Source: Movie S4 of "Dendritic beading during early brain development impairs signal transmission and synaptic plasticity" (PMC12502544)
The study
The authors use brief NMDA exposure or seizure-like activity to cause excitotoxic injury in the brain of young mice, and study the varicose swelling of dendrites ("beading"), its effects on dendritic function, and hyperosmotic treatments used clinically for brain edema.

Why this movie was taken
It tests dendritic calcium signals in a slice given NMDA (30 µM, 10 min) and mannitol (+40 mOsm). Acute neocortical slice from a Thy1-GCaMP6s mouse pup (P10 in the matching figure legend), more than 40 min after NMDA. GCaMP6s is sparsely expressed in neurons and brightens when calcium rises. A single electrical stimulus is given through an electrode in layers IV/V, after a baseline of about 8-10 s. Two-photon imaging of one plane at about 29 Hz; recordings in the study last 60 s and are later down-sampled to about 7.5 Hz. Left: raw signal in a colour heat scale. Right: ΔF/F0 in grey (brighter is a larger rise over baseline). The white box marks the same example dendrite, classed as beaded, in both panels. Median-filtered. No clock is shown. Scale bar probably 10 µm (from the matching figure).

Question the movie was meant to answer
How does calcium in beaded and neighbouring dendrites respond to the stimulus after mannitol treatment?

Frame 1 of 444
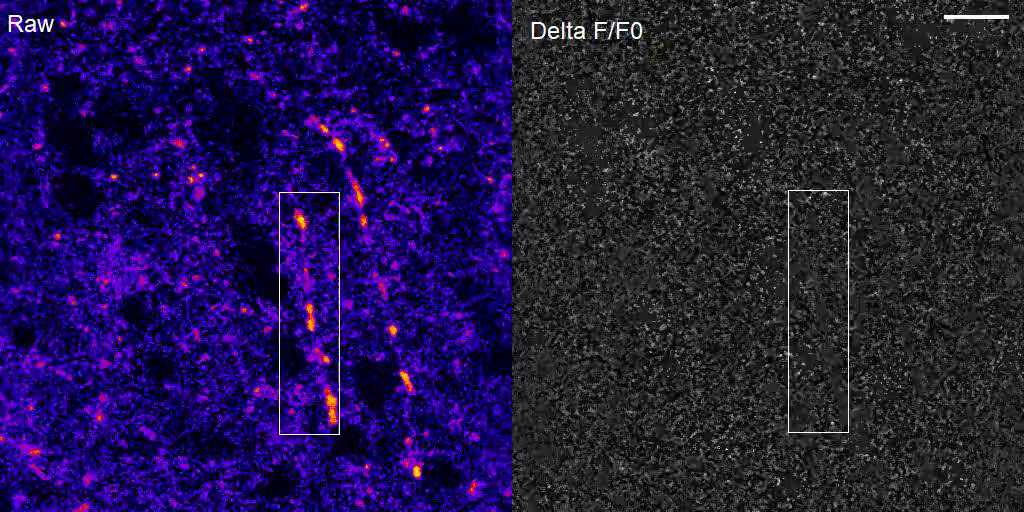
This slice holds living neocortical neurons, a sparse subset of which express GCaMP6s, so the indicator picks out their dendrites amid dimmer neuropil. The dark, rounded gaps are probably cell bodies lacking the indicator, or vessels. Dendrites normally are fairly even cables: synaptic glutamate depolarizes them, calcium enters through NMDA receptors and voltage-gated channels, back-propagating spikes can add more, and pumps and exchangers then clear it. Excess NMDA receptor activation loads dendrites with ions, and water follows, which is thought to swell them into beads joined by thin necks. Mannitol raises extracellular osmolarity and should draw water back out. The electrical stimulus in layers IV/V will test whether dendrites still shaped this way can raise calcium, and whether the rise spans both beads and necks.

At present the tissue is at rest, before the stimulus. The boxed dendrite is a broken row of bright swellings separated by faint stretches, and a neighbouring process, or more than one, looks similar, so beading persists here despite mannitol, although a dendrite weaving through a single optical plane would also look interrupted. Bright beads need not mean high calcium, since a wider segment holds more indicator. ΔF/F0 shows only scattered noise with no dendrite outlined, so no coordinated calcium rise is under way.

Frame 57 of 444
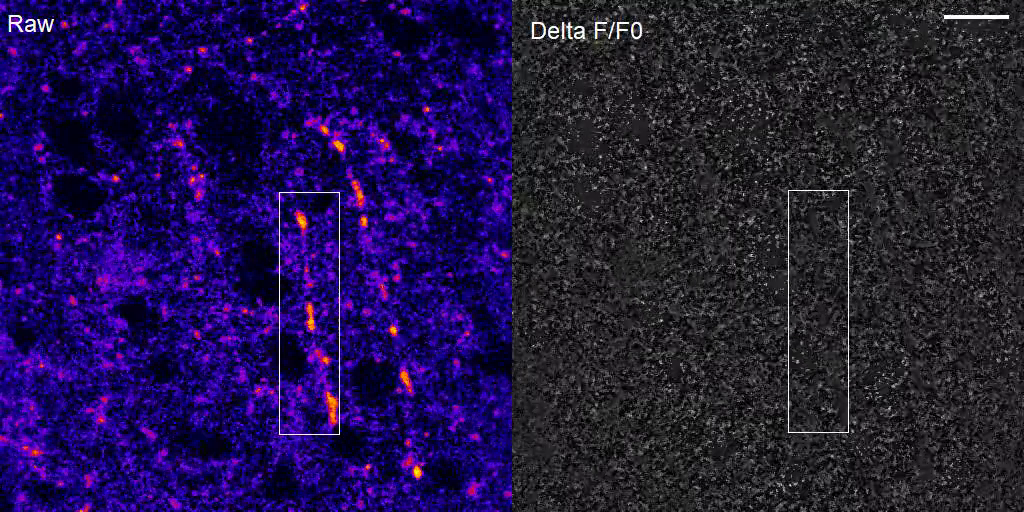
The dendrites stay at rest through this interval, about 7.5 s if the 444 frames span the 60 s recording, so the stimulus is probably imminent. In ΔF/F0 neither the boxed dendrite nor its neighbours rise above the noise, so no spontaneous calcium event large enough to detect, and no steady climb, occurs here. Steady calcium suggests that entry and clearance are in balance. ΔF/F0 cannot show whether that resting level is itself raised after NMDA, because it is measured relative to this baseline.

The beads of the boxed dendrite keep their positions and shapes, as expected if the swelling is a slow change in volume; a few seconds is too short to judge whether mannitol is reversing it. A faint thread repeatedly shows below the uppermost bead, which favours a thin neck in the plane over a dendrite simply leaving it. Whether calcium can rise in these segments remains untested.

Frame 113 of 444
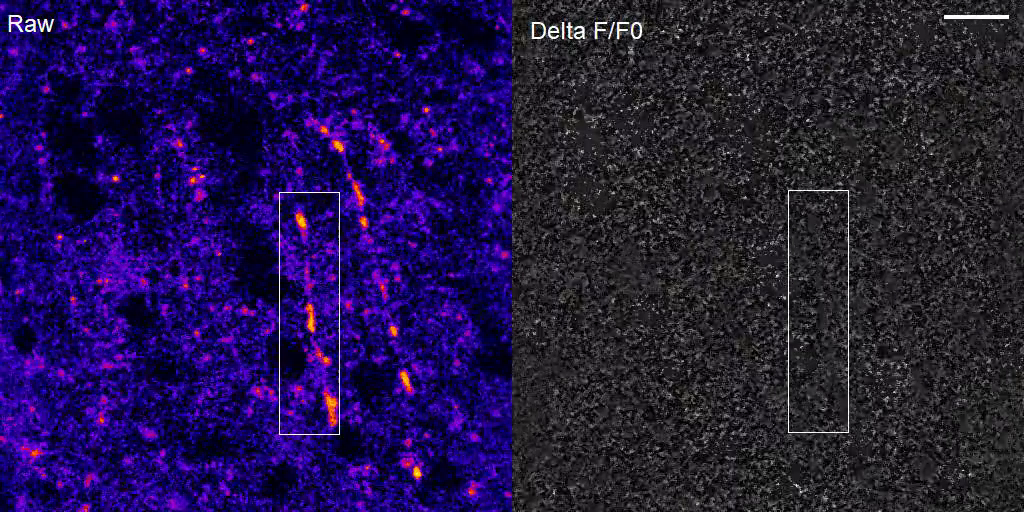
The dendrites still show no calcium response, although the stimulus should have fallen early in this interval (roughly 7.5 to 15 s) if the recording follows the stated 8-10 s baseline. Neither the boxed beads, their neck nor the neighbouring processes rise above the noise in ΔF/F0. GCaMP6s signals typically take a second or more to fade, so a large, lasting rise would be hard to miss, but a small or brief one could be.

The surrounding neuropil is equally quiet, so the silence is not peculiar to the beaded dendrite. Either the stimulus has not yet arrived, or it failed to evoke enough input or spiking here. If it was delivered, possible causes are weak recruitment of axons, impaired synapses, or dendrites too depolarized after NMDA for their channels to open. High resting calcium could also leave GCaMP6s little range to brighten. These frames cannot separate these options.

The beads and the faint neck persist unchanged, so mannitol produces no visible reversal over these seconds.

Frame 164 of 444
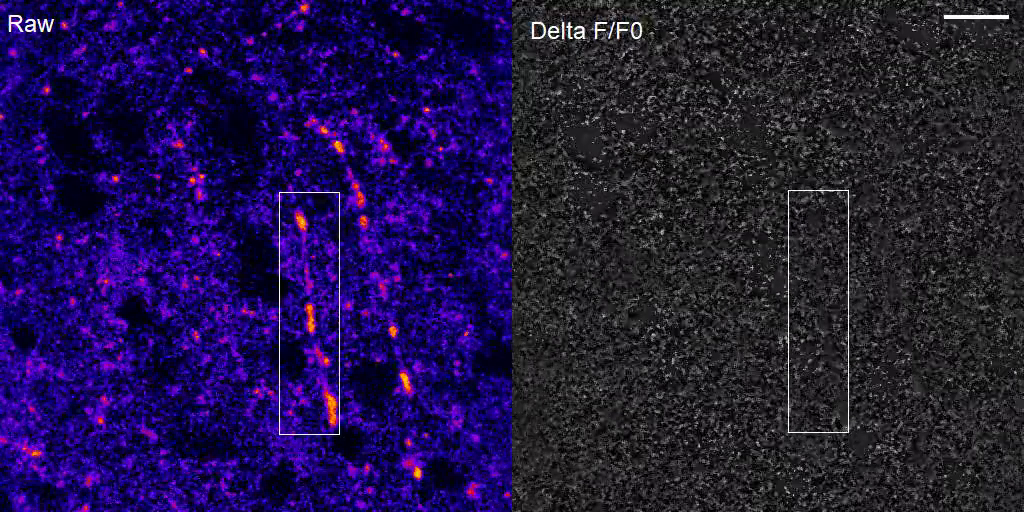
The dendrites and surrounding neuropil remain at rest through roughly 15 to 22 s (if the movie spans 60 s), with no detectable calcium response. In ΔF/F0 neither the boxed beads and necks nor the neighbouring beaded processes emerge from the noise, and the raw GCaMP6s signal only flickers. The whole field is equally flat, so the simplest reading is that the stimulus has not yet been delivered and this recording has a longer baseline than the stated 8-10 s. Nothing resembling delayed network firing or a depolarizing wave crosses the neuropil either.

The boxed dendrite keeps a faint thread running from its uppermost bead toward the next, which strengthens the case that thin necks join these swellings. If the stimulus has in fact passed, beading alone probably does not explain the silence, because the neuropil is silent too; failed recruitment, weak synapses or persistent depolarization would then be possible. The unchanged beads give no sign of recovery under mannitol on this short timescale.

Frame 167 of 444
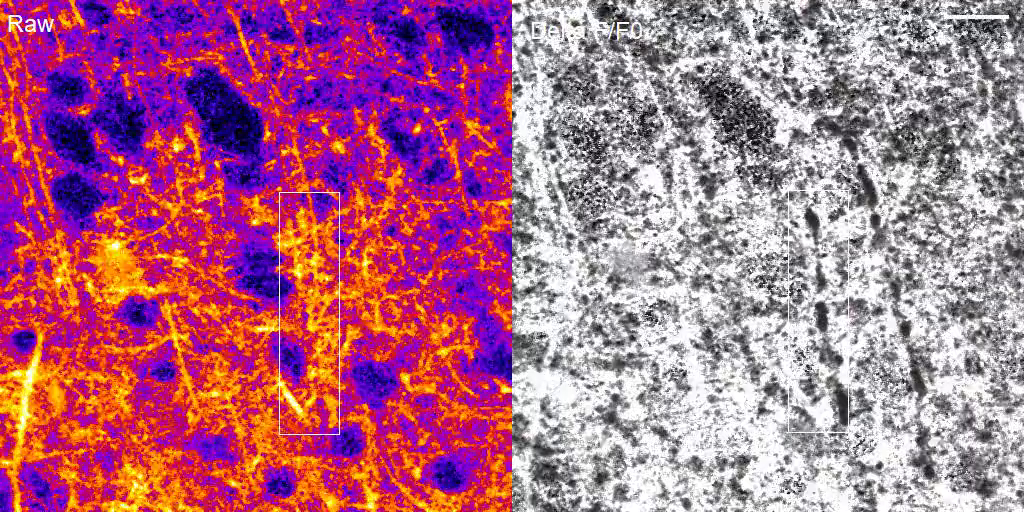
The surrounding neurons now mount a strong, field-wide calcium rise, while the beaded dendrites largely fail to join it. GCaMP6s brightens throughout the neuropil, reaching over 90% of its peak within three frames (about 0.4 s if the movie spans 60 s), and reveals straight, continuous processes invisible at rest. In the first bright frame the lower field looks ahead of the upper, but the lag grows evenly from the first scanned line to the last and is gone one frame later, so it probably reflects scanning during the rise rather than spread through tissue. The lower field does respond more strongly. Such a near-synchronous onset suggests stimulus-driven synaptic input and spiking rather than a slowly spreading depolarization. The earlier frames were therefore probably all baseline.

In ΔF/F0 the boxed dendrite and its beaded neighbour stand out as dark silhouettes. In the raw signal their beads do brighten, but only by about half as much as the neuropil beside them and in step with it. Unlabelled dark gaps brighten by a quarter to a half, so spilled neuropil light, a known contaminant in two-photon imaging (PMC8060029), may explain most of the beads' gain. Healthy-looking processes micrometres away respond, so the deficit is local to the beaded ones. Lasting depolarization, weakened inputs or poor conduction through necks could explain it, as could calcium already high enough to nearly saturate GCaMP6s. Mannitol has evidently not restored these dendrites' response.

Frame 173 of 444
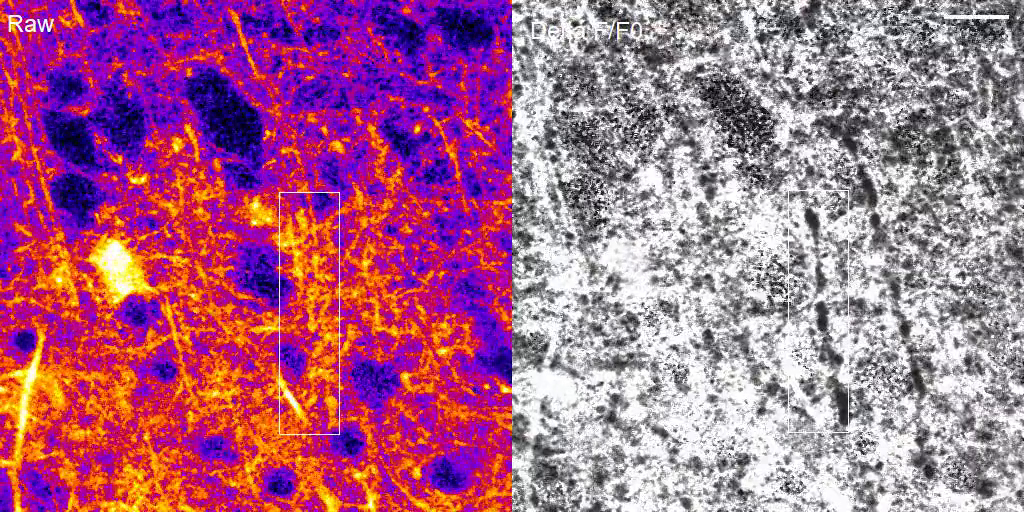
The responding neurons now carry their calcium rise into the cell body, while the surrounding neuropil passes its peak. Over these six frames (about 0.8 s if the movie spans 60 s), a GCaMP6s-positive soma left of the boxed dendrite climbs steadily and then levels off, and a smaller body just outside the box's upper end also emerges. Meanwhile the upper neuropil dims slightly. A soma has less membrane per volume than a thin process, so calcium entering during spikes probably takes longer to build up there; thin processes also clear it faster.

The boxed dendrite and its beaded neighbour stay dark in ΔF/F0, so they show no delayed response either. This means little relative rise, not necessarily low calcium. The thread between the upper beads is dark too, so the failure spans neck and bead rather than leaving isolated responsive segments. Nearby somatic activation makes weak stimulation an unlikely cause, but depolarization, lost input and indicator saturation remain possible.

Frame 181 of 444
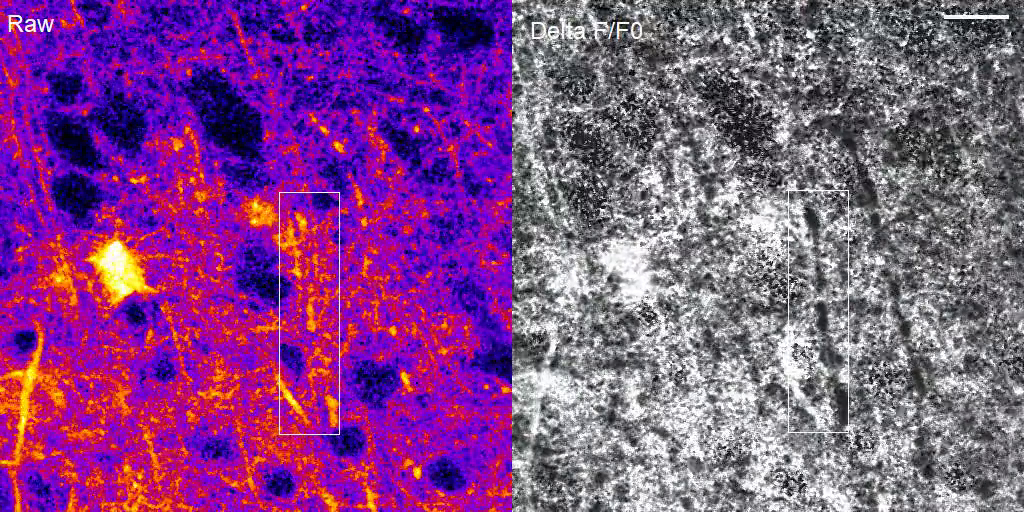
The surrounding neuropil is now clearing its calcium, while cell bodies hold theirs longer. GCaMP6s fades progressively over these eight frames (about 1.1 s if the movie spans 60 s). The upper field falls to a little over half of its peak rise, and the lower field, which responded more strongly, keeps about two thirds of its own. Pumps and exchangers probably drive the fall, although the indicator's own slow unbinding stretches it. The soma left of the boxed dendrite barely dims, as expected from its lower surface-to-volume ratio.

At the box's lower left, a rounded body stands out in ΔF/F0 as a bright rim around a darker centre, probably cytoplasm around an indicator-poor nucleus. Some dark gaps are therefore probably weakly expressing neurons, not all unlabelled cells or vessels.

The beaded dendrites remain dark in ΔF/F0 and still show no delayed rise. Their contrast softens because the surroundings fall, and their beads re-emerge in the raw signal for the same reason. Neither change indicates recovery.

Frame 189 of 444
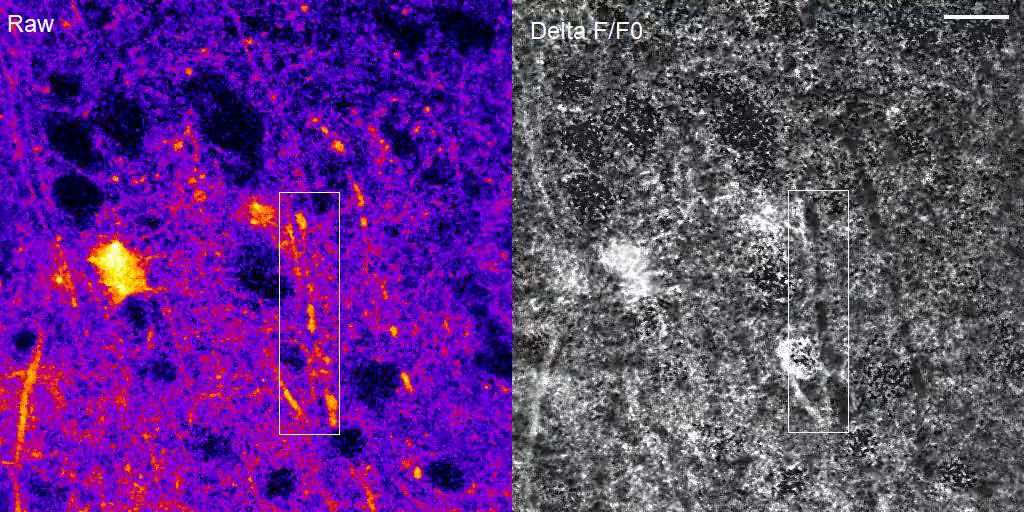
The neuropil has now cleared more than half of its evoked calcium, and the large soma left of the boxed dendrite is only starting to follow. Over about 1.1 s, the neuropil's GCaMP6s signal falls from roughly 60% to 35-40% of its peak rise. The straight process near the left edge still holds about half of its own. The soma slips modestly in ΔF/F0, to about 85%, consistent with slower clearance from a large volume.

The rimmed cell at the box's lower left also keeps most of its calcium rise, as does an oblique process just below it, probably its dendrite. This process responds right beside the beaded dendrite, which again argues for a local deficit rather than poor tissue or weak stimulation.

The beaded dendrites show no late rise; their silhouettes fade because their surroundings return toward baseline. A thin process flanking the uppermost bead stays raised in ΔF/F0. It was not visible at rest and runs beside the bead rather than out of its lower tip, so it is a separate, responsive neurite and not the neck seen earlier.

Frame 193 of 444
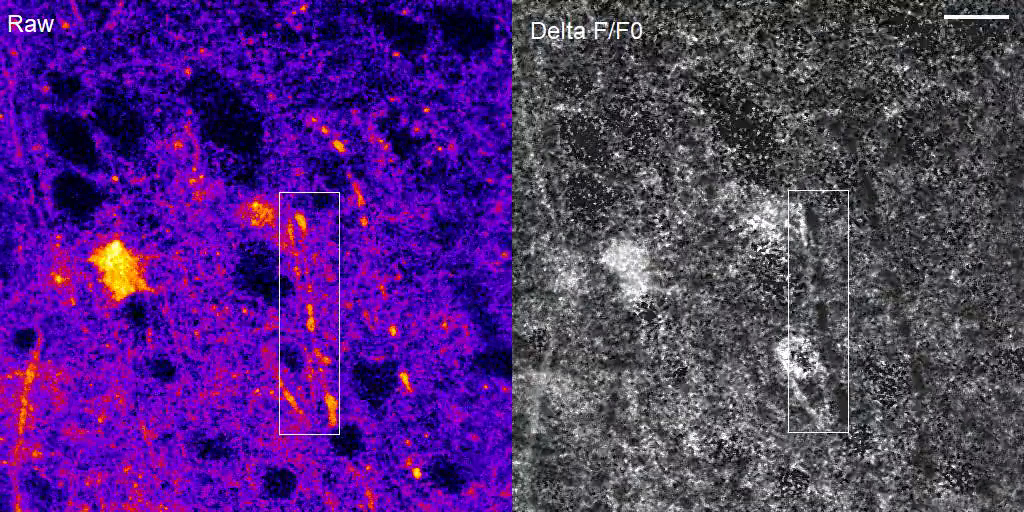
The thin neurites and neuropil continue to clear calcium, ahead of most cell bodies. Over these four frames (about 0.5 s if the movie spans 60 s), the neuropil drops to roughly a quarter to a third of its peak GCaMP6s rise, and the straight process near the left edge falls to just over 40%. The large soma dims slightly, to about three quarters. The rimmed cell and its probable dendrite both fade but stay raised, the dendrite a little faster, again fitting quicker removal from thin compartments.

The thin process flanking the uppermost bead stays raised in ΔF/F0 in every frame. It lies only about 3 µm from the silent bead if the bar is 20 µm, which would give the large soma a plausible cortical size of about 11 by 15 µm; a 10 µm bar would halve both. The two therefore probably shared similar surroundings, which points to a fault within the beaded dendrite or its own inputs.

The beaded dendrites show no late rise. Their remaining darkness need not mean falling calcium, since brighter structures look less noisy in ΔF/F0.

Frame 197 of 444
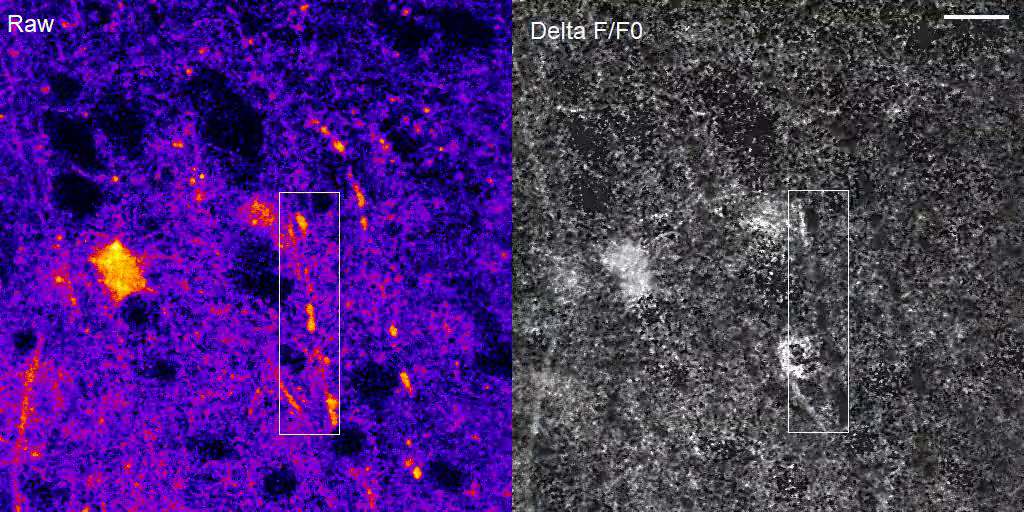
The neurons continue to clear calcium, and the cell bodies have clearly joined the decline. Over about 0.5 s (if the movie spans 60 s), the large soma left of the boxed dendrite dims in raw GCaMP6s to about two thirds of its peak rise. The smaller body at the box's upper end fades too, and the rimmed cell, though still raised, is falling somewhat faster than the large soma. The neuropil is down to about a fifth of its peak rise, while the straight process near the left edge keeps about a third.

The thin process beside the uppermost bead still outlasts most other neurites, so thickness alone does not set clearance. It may have taken in more calcium, or be a dendrite of the slowly recovering smaller body beside it; this is a guess.

The beaded dendrites' raw signal slips only slightly, in step with the fading neuropil, as expected if spilled light supplied most of their earlier gain. They show neither a delayed rise nor a decay that can be told apart from their surroundings. That fits little calcium change, but a nearly saturated indicator would look the same.

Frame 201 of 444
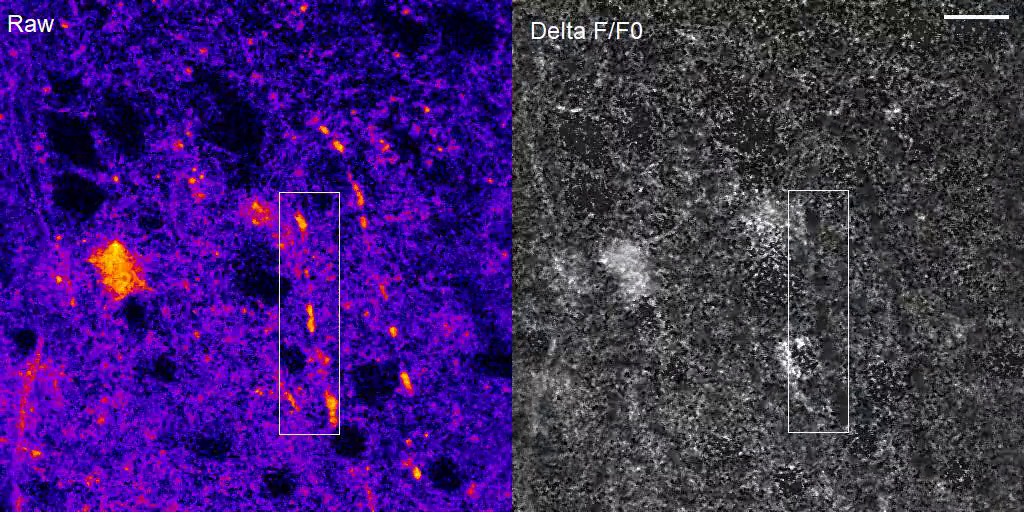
The neuropil has now cleared over four fifths of its evoked calcium, leaving the cell bodies and a few thin processes as the main sites still above baseline. Over about 0.5 s (if the movie spans 60 s), the process beside the uppermost bead, which had outlasted most neurites, drops in both raw GCaMP6s and ΔF/F0. The rimmed cell and its probable dendrite weaken too. The large soma left of the box still holds more than half of its peak rise, and the smaller body at the box's upper end about half. This again broadly fits faster removal from thin compartments, although the soma's outline shifts between frames, so slight tissue movement may exaggerate the loss of thin processes.

The boxed dendrite and its beaded neighbour keep bright beads in the raw signal, with no delayed rise in ΔF/F0. They have therefore shown no clear response of their own through most of their neighbours' recovery, and their beads have not visibly shrunk under mannitol. Saturated indicator remains an alternative to absent calcium entry.

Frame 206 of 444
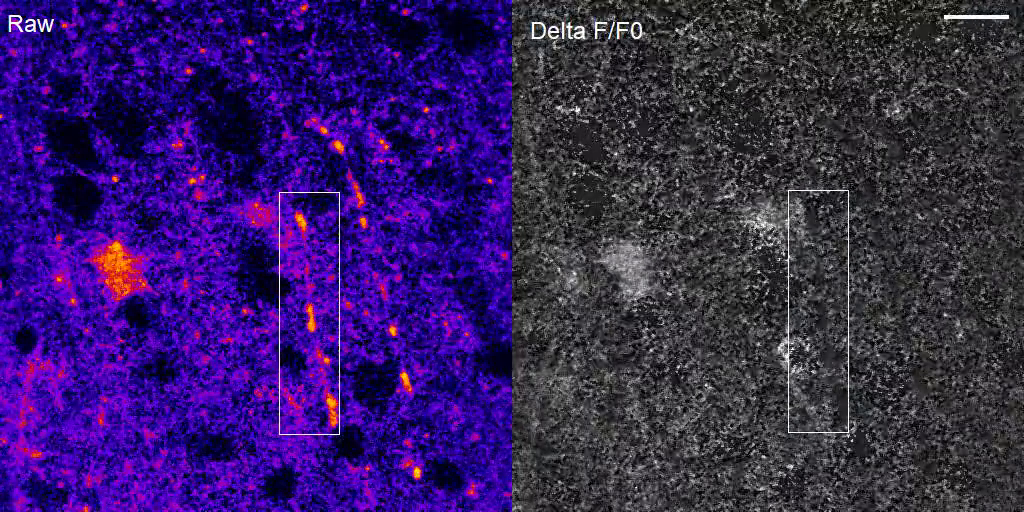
The cell bodies are now well into their own calcium clearance. Over about 0.7 s (if the movie spans 60 s), the large soma left of the boxed dendrite falls to just over 40% of its peak rise in raw GCaMP6s and ΔF/F0, and the smaller body at the box's upper end to about 35%. The rimmed cell drops further, to below a third, so the large soma is the slowest of the three. The rimmed cell's probable dendrite is weak but still above the neuropil. The responding neurons are therefore recovering rather than remaining overloaded, so their calcium removal works at least well enough to handle most of this stimulus.

As the neuropil darkens, a faint thread reappears just above the middle bead, in line with the row and darker than its surroundings in ΔF/F0. It fits the thin neck seen at rest, distinct from the responsive process beside the uppermost bead. The beads keep their shape, with no late response or visible shrinkage.

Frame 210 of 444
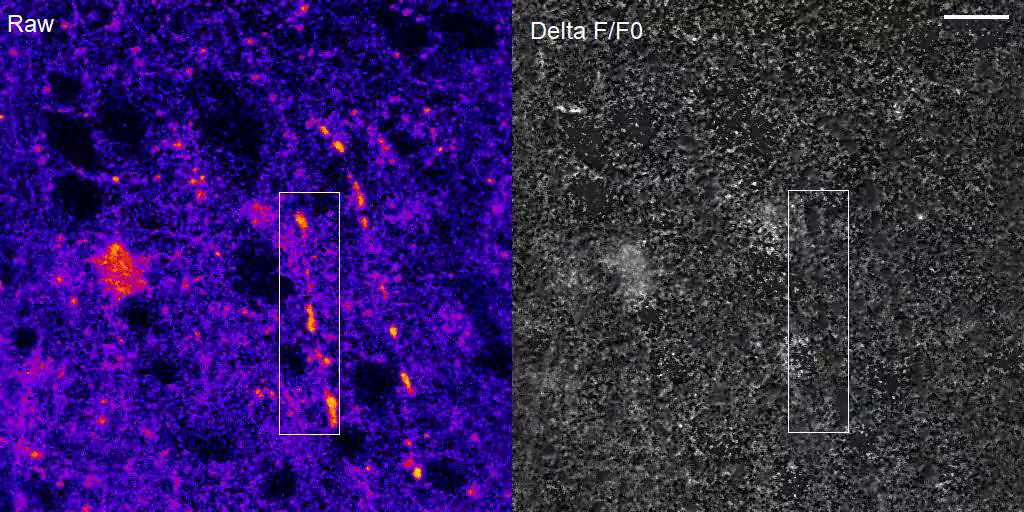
The cell bodies continue clearing calcium. Over about 0.5 s (if the movie spans 60 s), all three visible bodies lose a similar share of their remaining signal: the large soma falls to about a third of its peak rise, the smaller body at the box's upper end to just over a quarter, and the rimmed cell to about a fifth, where its ring breaks into scattered speckle. The rimmed cell therefore keeps its lead over the large soma. The large soma may have taken in more calcium, or its stronger GCaMP6s expression may buffer calcium and slow its removal; both are guesses.

With the surroundings dimmer, a faint thread briefly runs almost unbroken from the boxed dendrite's uppermost bead to its middle bead, without a matching ΔF/F0 rise. This strengthens the case that a thin neck joins them, alongside the separate responsive process. The beads still show neither a late response nor visible shrinkage.

